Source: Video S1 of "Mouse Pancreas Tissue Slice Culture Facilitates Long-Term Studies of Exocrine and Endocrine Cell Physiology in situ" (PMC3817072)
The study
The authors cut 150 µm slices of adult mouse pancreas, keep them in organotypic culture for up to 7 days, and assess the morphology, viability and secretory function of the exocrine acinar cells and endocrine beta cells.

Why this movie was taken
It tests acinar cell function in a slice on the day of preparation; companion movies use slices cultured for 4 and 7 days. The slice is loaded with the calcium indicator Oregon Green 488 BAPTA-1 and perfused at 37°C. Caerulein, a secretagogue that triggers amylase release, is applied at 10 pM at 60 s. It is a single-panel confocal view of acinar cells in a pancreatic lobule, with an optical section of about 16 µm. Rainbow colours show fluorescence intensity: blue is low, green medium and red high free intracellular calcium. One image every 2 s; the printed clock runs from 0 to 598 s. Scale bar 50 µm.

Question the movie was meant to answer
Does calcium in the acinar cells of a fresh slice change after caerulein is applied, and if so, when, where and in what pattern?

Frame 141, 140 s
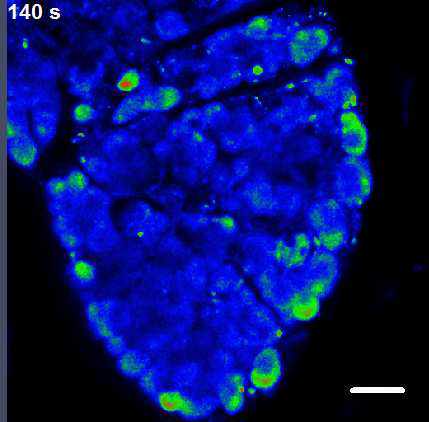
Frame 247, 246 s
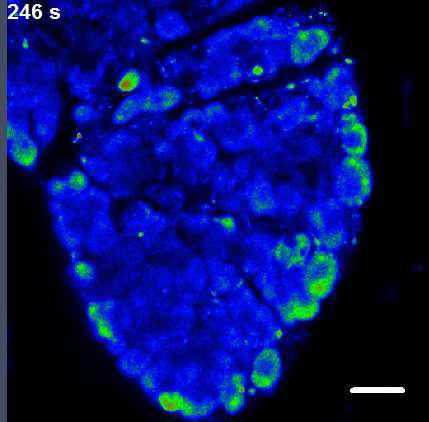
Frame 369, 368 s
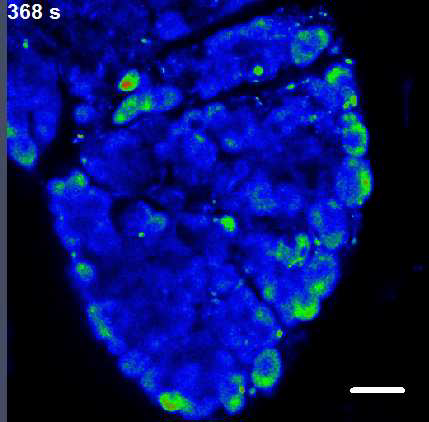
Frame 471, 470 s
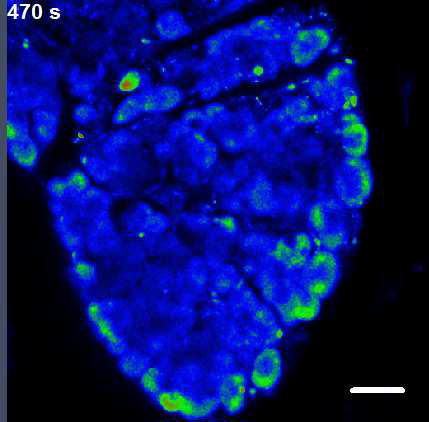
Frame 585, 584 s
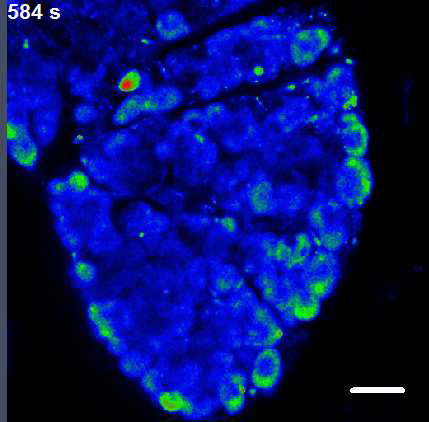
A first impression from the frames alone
Activation may travel cell by cell around a dark hole, always in the same order and increasingly tightly. Seen: the cell patch on one side of the hole is bright at about 119, 273, 428 and 530 s. The arc over the hole is bright at about 153, 325, 445 and 547 s. The patch on the far side is weakly raised at about 188, 359, 462 and 547 s. The order side, arc, far side appears to repeat, and the total delay falls from roughly 70-85 s to about 35 s and then 17 s or less. Times come from images about 17 s apart, so delays are coarse and the far-side patch is faint. Inference: the steps are far too slow for an ordinary intracellular calcium wave. Either cells recruit one another through gap junctions or a secreted factor, or they are independent oscillators with a fixed phase gradient that narrows. The notes describe interior responses only as brief and local.

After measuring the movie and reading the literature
No calcium relay seen around the dark hole
Three pancreas cell patches that seemed to light up one after another around a small hole turn out, frame by frame, to pulse in a different order around each of four middle-patch pulses; the hole's whole rim pulses as one unit, and only two of the three patches keep a loose common rhythm.

Stated first: the mechanism could not be tested. The movies include no gap-junction blocker and no depth series, so coupling, acinus membership and the identity of the hole remain inference. What could be tested is timing.

After caerulein, acinar cells pulse with calcium roughly every 70 s by the printed clock. The first reader, using stills 17 s apart, saw three patches around a dark hole light up in a constant order (side, arc, far) and ever more closely together.

All three patches are real, with repeated spikes in full-rate traces and frame views. The constant order is not there. The side and far patches spike six times, the arc four. Around the four arc spikes the nearest-event order differs every time; counting from side spikes, the claimed order occurs in one of six cycles and the arc is silent in two. The reader's chain reappears if each arc spike is joined to the next far spike, but twice this skips a far spike that had already occurred. Across the lobule, separated neighbouring triples keep one order in 3 of 1,995 cases, against 4 of 4,000 distant triples; planted relays were found in 49 of 50. Day 4 looks alike (5 of 1,905 against 4 of 4,000) and day 7 offers only one triple.

Three measurements go against this reading. The time spread of the three patches around each arc spike does fall, 49, 33, 33, 18 s; shuffled arcs fall as steeply in 17% and monotonically in 8%. The far patch follows the side patch six times in six, which surrogates do in 1.4-2%, though 43 of 820 six-event pairs are at least as regular and one-signed, and the pair was picked after the fact. Separated neighbours are slightly more phase-locked than distant cells on days 0 and 4. Weak coupling of two patches therefore stays open; a fixed-order relay does not.

All 12 sectors of the hole's rim follow the arc trace and not the others, so the three patches do not ring it. It is probably the dye-poor interior, perhaps nucleus, of one cell.

The source paper shows oscillations, one trace per day in Fig. 4B, and no cell order. The nearest opened study, PMC9165796, uses the same dye and cerulein dose and already describes synchronous, phase-locked and asynchronous acinar cells with an erratic intercellular course. Nothing firm is left as new.

Caveat: the clock advances 1 s per frame but the paper states 2 s per image, so lags might double; orders and phases would not change.

Verdict: spiking confirmed; the constant-order relay fails the reader's own test; tightening is not beyond chance.

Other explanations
1) Weak coupling of side and far. For: 6 of 6 follow, p 0.014-0.02. Against: chosen after the fact from three pairs; lags vary almost fivefold (7-33 s); the two are 45 px (about 41 um) apart with the arc patch between; by another measure it is ordinary, since 43 of 820 six-event pairs (5%), mostly distant, show one-signed lags at least as regular; of the 5 cells of 194 firing within 35 s after every side spike, 3 lie 108-282 px away and one, 11 px away, is probably the same cell. About 35%.
2) Chance similarity of rhythm after a common drug start. Typical interval 71 s, IQR 58-88. Explains side-far residual; about 60%.
3) Late convergence of the three phases without fixed order. For: falling spread. Against: p 0.08-0.17, side-far lags do not shrink. About 8%, not exclusive of 1.
4) Fixed-order relay round a lumen (first reader). Contradicted by order, missing members and the single-unit rim. About 3%.
5) Drift, splice or interpolation: absent. Optical bleed exists between touching traces (PPC 0.151, partly split cells) but cannot create spikes delayed by 7-57 s. About 2%.

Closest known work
PMC9165796 (opened by passages), the nearest: mouse pancreas slices, OGB-1, acetylcholine and cerulein including 10 pM. Same: preparation, dye, secretagogue dose, semiregular oscillations similar within and different between acini; intercellular activity 'quite erratic and without a clear course', with synchronous, phase-locked or asynchronous behaviour; gap-junction spread discussed. Differs: cells within its acini are well synchronised (median coactivity 0.64-0.73, for acetylcholine), whereas side, arc and far here are mostly not, perhaps because they belong to different acini (untested). Left as new: nothing beyond one loosely locked pair. 
Search results only, not opened: PMC5226819 (gap-junction model), PMC6046068 (lobule calcium), PMC10952723 (commentary).

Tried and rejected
Fixed order side-arc-far: 1 of 6 side cycles. Shrinking side-far lag: r with cycle +0.40. Hole as a lumen ringed by the three patches: 12 of 12 sectors follow the arc. Drift, splices, interpolation: absent. Local constant-order triples: 0.2% vs 0.1% distant on day 0 and 0.3% vs 0.1% on day 4, overlapping triples so no p value given. Strong local coupling: non-touching neighbours <45 px give PPC 0.023 vs 0.005 on day 0 (p=0.011), 0.029 vs -0.022 on day 4 (p<0.001), -0.127 vs -0.080 on day 7 (p=0.73); pairs are not independent, so these p values are optimistic. Not runnable: gap-junction block, 3D imaging. Limits: automatic segmentation splits or merges some cells; intensities come from a colour table, so amplitudes are approximate.

